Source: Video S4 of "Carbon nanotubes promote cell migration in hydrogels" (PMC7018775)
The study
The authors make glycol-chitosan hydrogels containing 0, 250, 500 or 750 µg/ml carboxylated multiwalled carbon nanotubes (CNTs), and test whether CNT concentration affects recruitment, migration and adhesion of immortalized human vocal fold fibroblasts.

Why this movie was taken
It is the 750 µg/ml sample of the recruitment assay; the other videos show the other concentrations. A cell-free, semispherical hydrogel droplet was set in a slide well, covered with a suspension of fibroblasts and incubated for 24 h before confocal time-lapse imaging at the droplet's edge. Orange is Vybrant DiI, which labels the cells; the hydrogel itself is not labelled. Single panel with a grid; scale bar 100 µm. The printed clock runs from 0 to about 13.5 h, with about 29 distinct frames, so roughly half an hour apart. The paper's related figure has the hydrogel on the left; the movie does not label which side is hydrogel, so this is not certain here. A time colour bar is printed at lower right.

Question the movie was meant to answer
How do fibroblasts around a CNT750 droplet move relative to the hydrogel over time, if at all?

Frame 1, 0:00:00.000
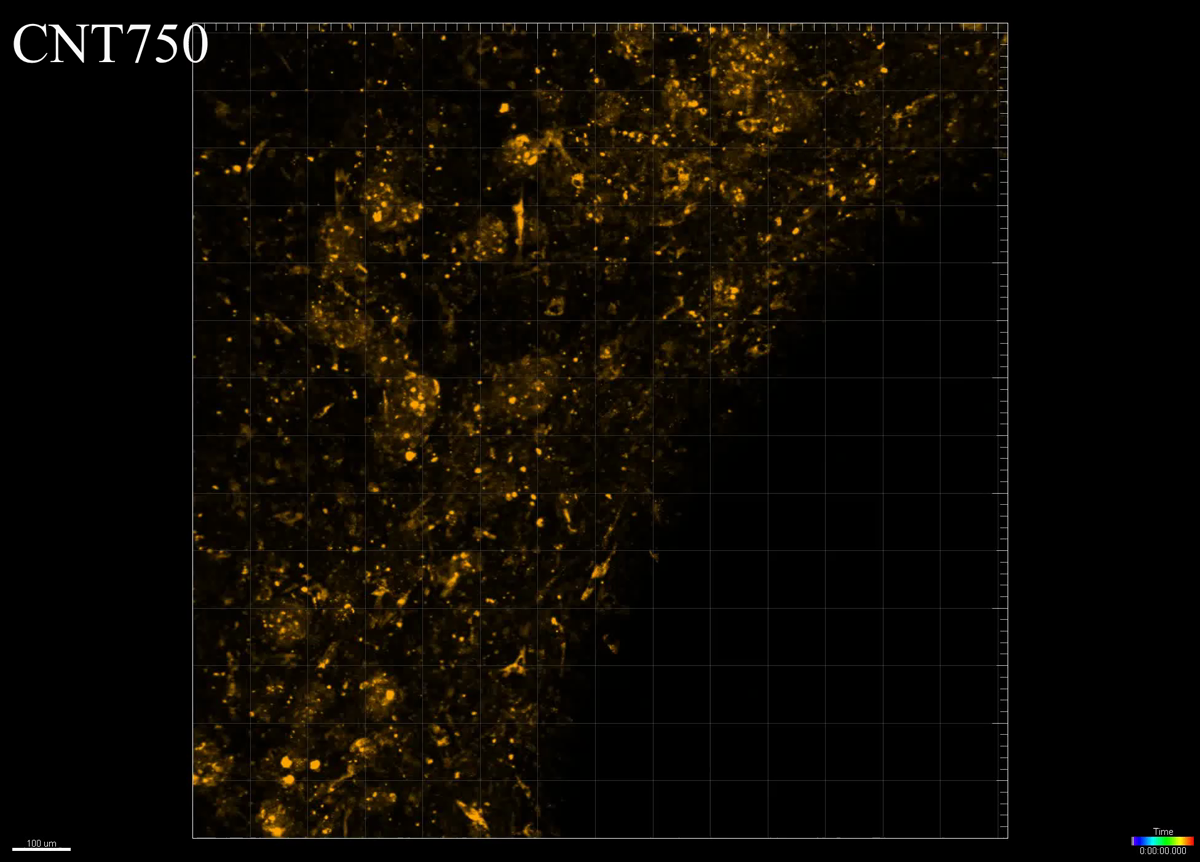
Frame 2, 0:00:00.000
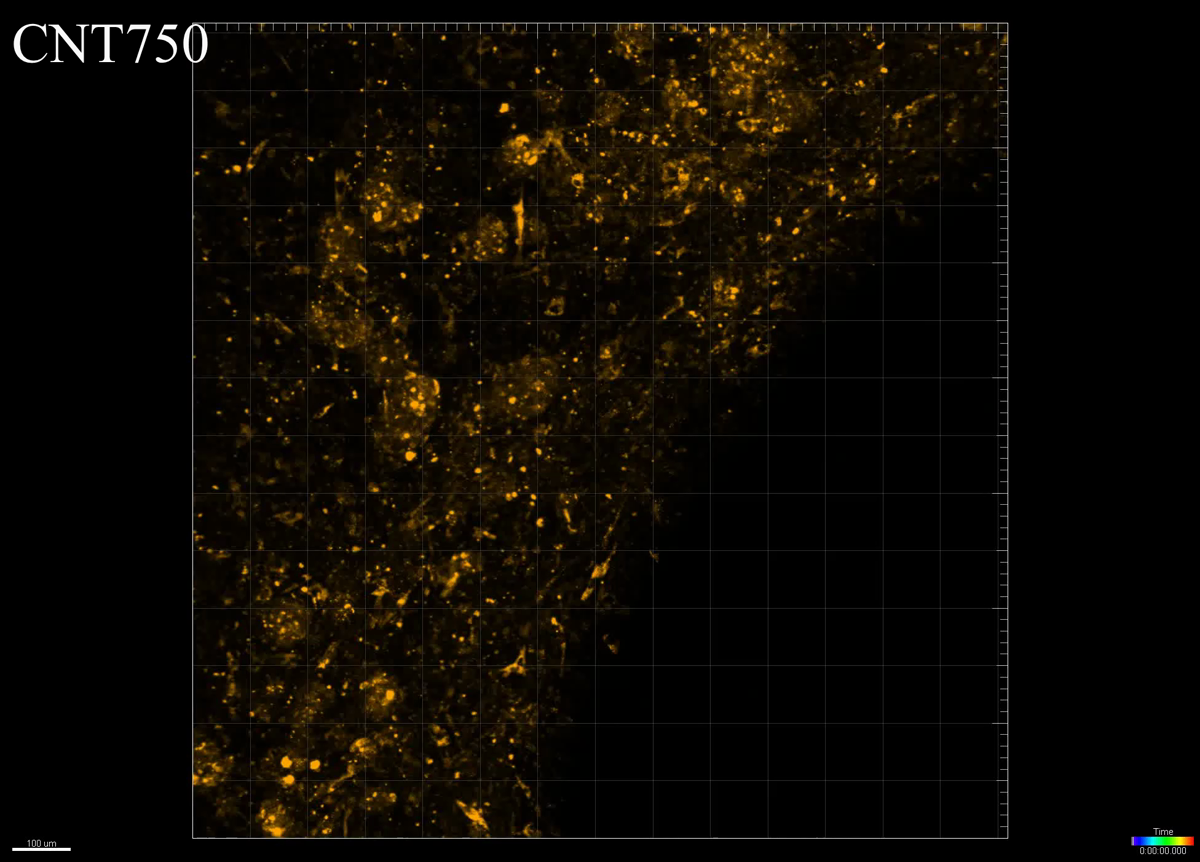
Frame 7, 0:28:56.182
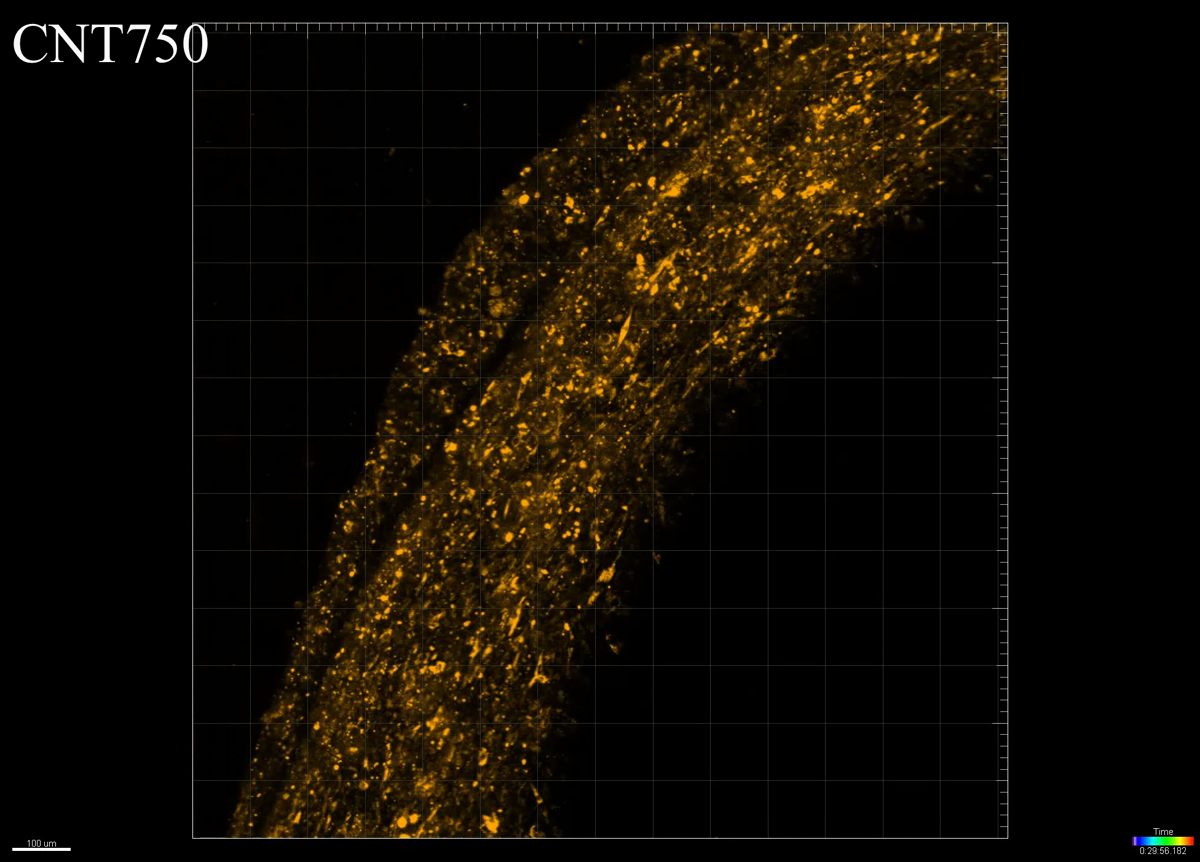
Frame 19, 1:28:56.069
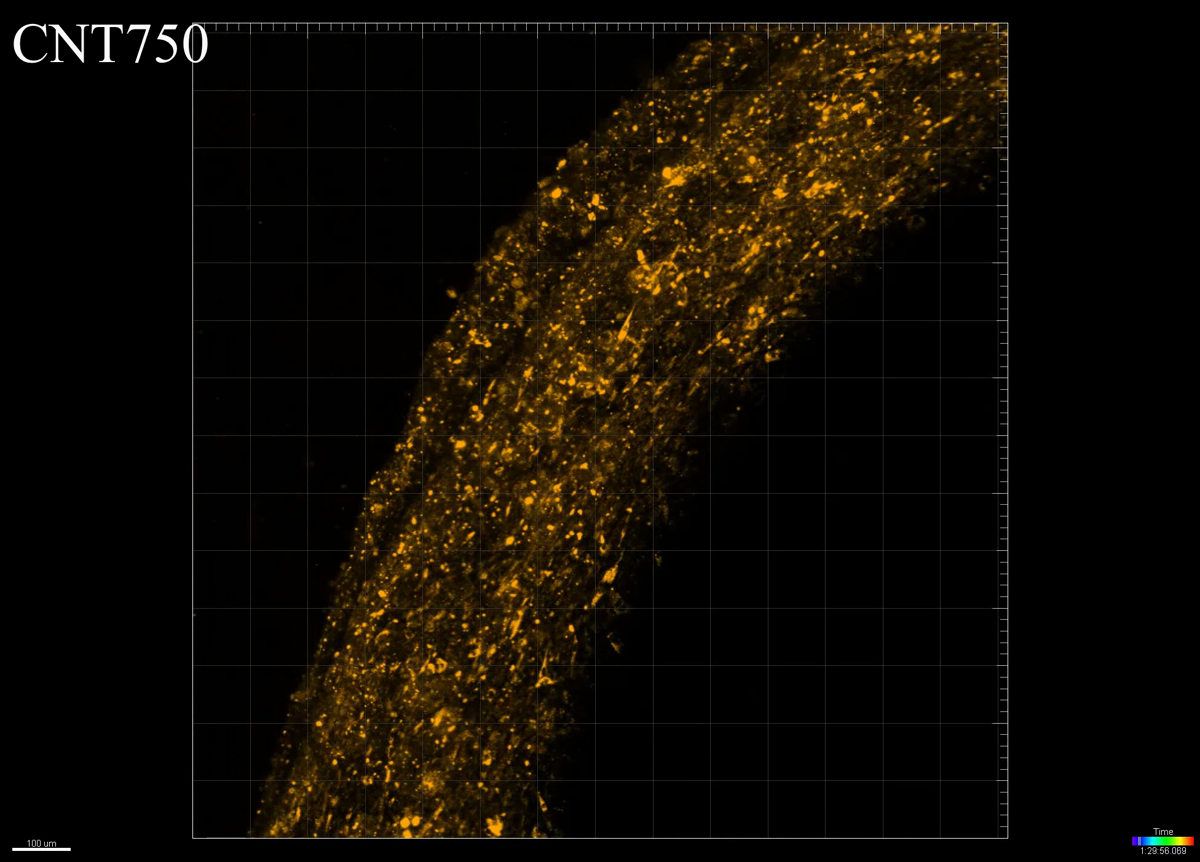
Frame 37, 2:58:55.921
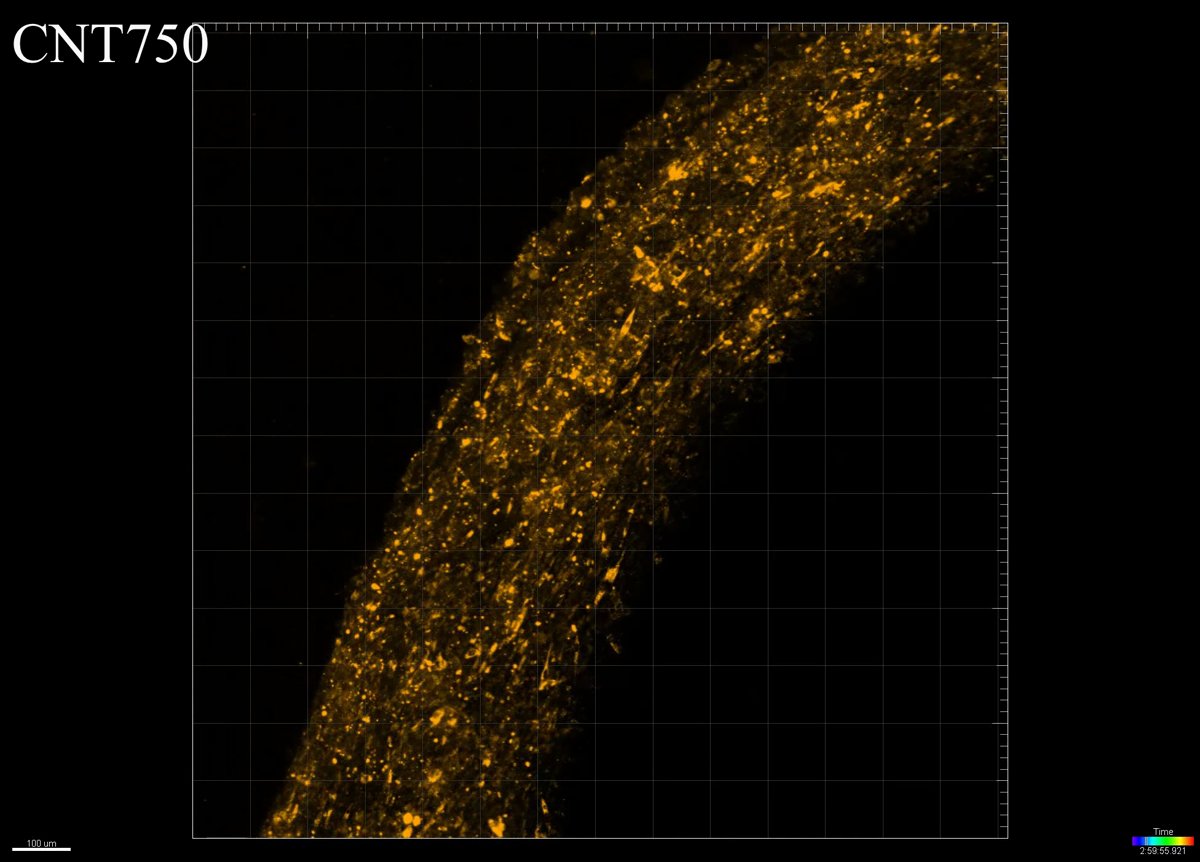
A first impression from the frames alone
The collapse looks like almost pure radial compression, which may by itself align the fibroblasts along the band. In the frames, the spindle and its neighbouring cluster travel about 260 µm together. The line joining them turns by roughly 25-30 degrees toward the band axis. By my rough reading, their separation along the band is nearly unchanged, while their separation across it falls about three- to four-fold. The spindle itself tilts the same way. Inference: the layer was squeezed in one direction only. The many cells lying along the band afterwards could then have been turned passively, rather than aligning by contact guidance or by sensing the gel edge. The match rests on one pair of landmarks, and tilting out of the plane could mimic shortening.

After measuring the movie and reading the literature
Collapsing cell layer appears to turn its cells
In the half hour after filming began, a mat of fibroblasts fixed at a gel's edge shrank to less than half its width almost only in one direction, and most of its traceable elongated cells turned in the way a squeezed sheet would turn them, although some active turning cannot be excluded.

A mat of fibroblasts surrounds a cell-free gel droplet. Between the first two time points of the CNT750 movie, 29 minutes apart, the mat narrows abruptly. The first reader suspected, from one spindle and one cluster, that it was squeezed only across its width, and that this alone may align the cells.

The landmarks are real but were over-read: their joining line turned 10-16°, and their separation across the band fell 1.8- to 3.3-fold. The larger claim survives better testing. Registration gave 288 coherent matches. Displaced starting points gave none, and two of five landmark-free starts converged to the same strain; the others converged poorly or failed. The layer shrank to 0.45 across the band and kept 0.97 along it. The slight shortening along the band grows with distance from the gel much as for a ring drawn inward. The same kind of compression, of varying size, occurs in all four movies. A cohesive sheet held on one side and released elsewhere would do this; detachment and contractility are inferred.

Whether this alone aligned the cells is less certain. Order relative to the edge rose from 0.027 to 0.161 in this step and did not grow over the next 13 hours. In a test where each cell's own patches were left out, 32 of 68 elongated cells could be paired. Local strain predicted their new angle to 9.2°, against 17.3° for rigid turning (21 of 32 closer, p=0.0075). Against simply pointing along the band, 13.9°, the advantage is not significant here (20 of 32, p=0.21), nor in the Control. Pooled over the three strained movies it is (47 of 68, p=0.001). Cells keep memory of their starting angle in all four. Alignment gain followed the amount of compression across depth bands, and the little-compressed inner part of CNT250 gained nothing.

Several results limit the passive reading. Texture gained only about a third of the order that perfect deformation predicts. Paired cells over-align in CNT750 and Control and under-align in CNT500 and CNT250. CNT500 order keeps rising slowly. A partial active turn toward the band would look similar, and tilt cannot be excluded without z-stacks. There is one movie per condition.

Fig. 1b shows the narrowing as recruitment; its displacement plot peaks near 6 µm, and strain or alignment are not mentioned in what I read. Alignment by one-sided attachment is known for actomyosin gels (PMC5067607), and spontaneous retraction for fibroblast sheets (PMC13274700). This is a new case of known mechanics: compression firmly shown, passive turning probable.

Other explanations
1. Active alignment by edge sensing or contact guidance. Full turning to the band irrespective of start is disfavoured: starting-angle memory in 4 of 4 movies. A partial active turn is not excluded, since affine versus band is not significant in CNT750 or Control. Against it: order does not grow after 0.5 h in CNT750 and gain follows strain. For it: CNT500 order rises slowly, 0.113 to 0.17, and Control cells over-align relative to prediction. Probability as main cause in this step 0.2.
2. Rigid co-rotation without strain. 21 of 32 closer to affine (p=0.0075), but not separable in CNT500 or CNT250. In small patches, a rigid patch turned to the affine angle was no better than one co-rotated rigidly (p=0.68), though the full affine patch beat rigid (p=0.013). Probability 0.1.
3. Tilt or folding mimicking shortening. Tilt also turns projected lines affinely, so rotations cannot exclude it; no z-stack is available. A uniform 0.45 needs about 63° tilt, lifting roughly 600 µm of layer by hundreds of µm (inference). The outer lip and dark groove in frame 7 do suggest a fold at the free rim. Probability as main source of shortening 0.15.
4. Wrong match, splice or different field. Rejected: coherent matches, none with displaced anchors, static edge cells.
5. Individual migration. Rejected for this step: neighbours move as one continuous field, up to 363 µm in half an hour.

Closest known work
Nearest: PMC5067607 (opened). Isotropic contraction of an actomyosin gel attached in one dimension aligns its fibres along the attached axis, stated as a direct consequence of the contraction. Same mechanism; purified filaments, not cells.
PMC13274700 (opened): dense fibroblast layers detach spontaneously and contract over 5-25 min. Same retraction and time scale; there the sheet is pre-aligned, contracts in both directions, and order falls on peeling.
PMC8079399 (opened): osteoblast-like cells in collagen fixed on two sides align along the fixed axis; blebbistatin abolishes it, read as active tension. Same constraint, days-long culture.
PMC3933569 (opened; only the abstract passage was returned): steady stretch aligns cells on collagen gels, blocked by ML7. Opposite, active reading.
What is left as new: the strain field and cell-by-cell rotation test in a living fibroblast mat at a gel edge.

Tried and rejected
A looser pairing (44 pairs) gave affine error 12.4° against band 13.9°, and its slope test did not differ from a shuffled null (1.44; null 0.9-2.4), so it does not support passive turning over alignment to the band. It did show elongated-object order rising 0.16 to 0.55 (affine prediction 0.50). Small-patch rotation fits are biased by neighbours inside the patch. Whole-image affine warping over-predicts texture order about threefold, so texture alone proves nothing about passivity. The slope in a check excluded residuals over 45°; without that cut it is 1.06 in CNT750, 0.88 in CNT500 (sign right in only 11 of 18) and an implausible 1.96 in Control (9 of 11). Displaced-location controls have few pairs, and 1 of 7 in CNT500 gave 8.9°, as good as the true value. Control matches cover mainly near-gel material; CNT500's free side is poorly covered.

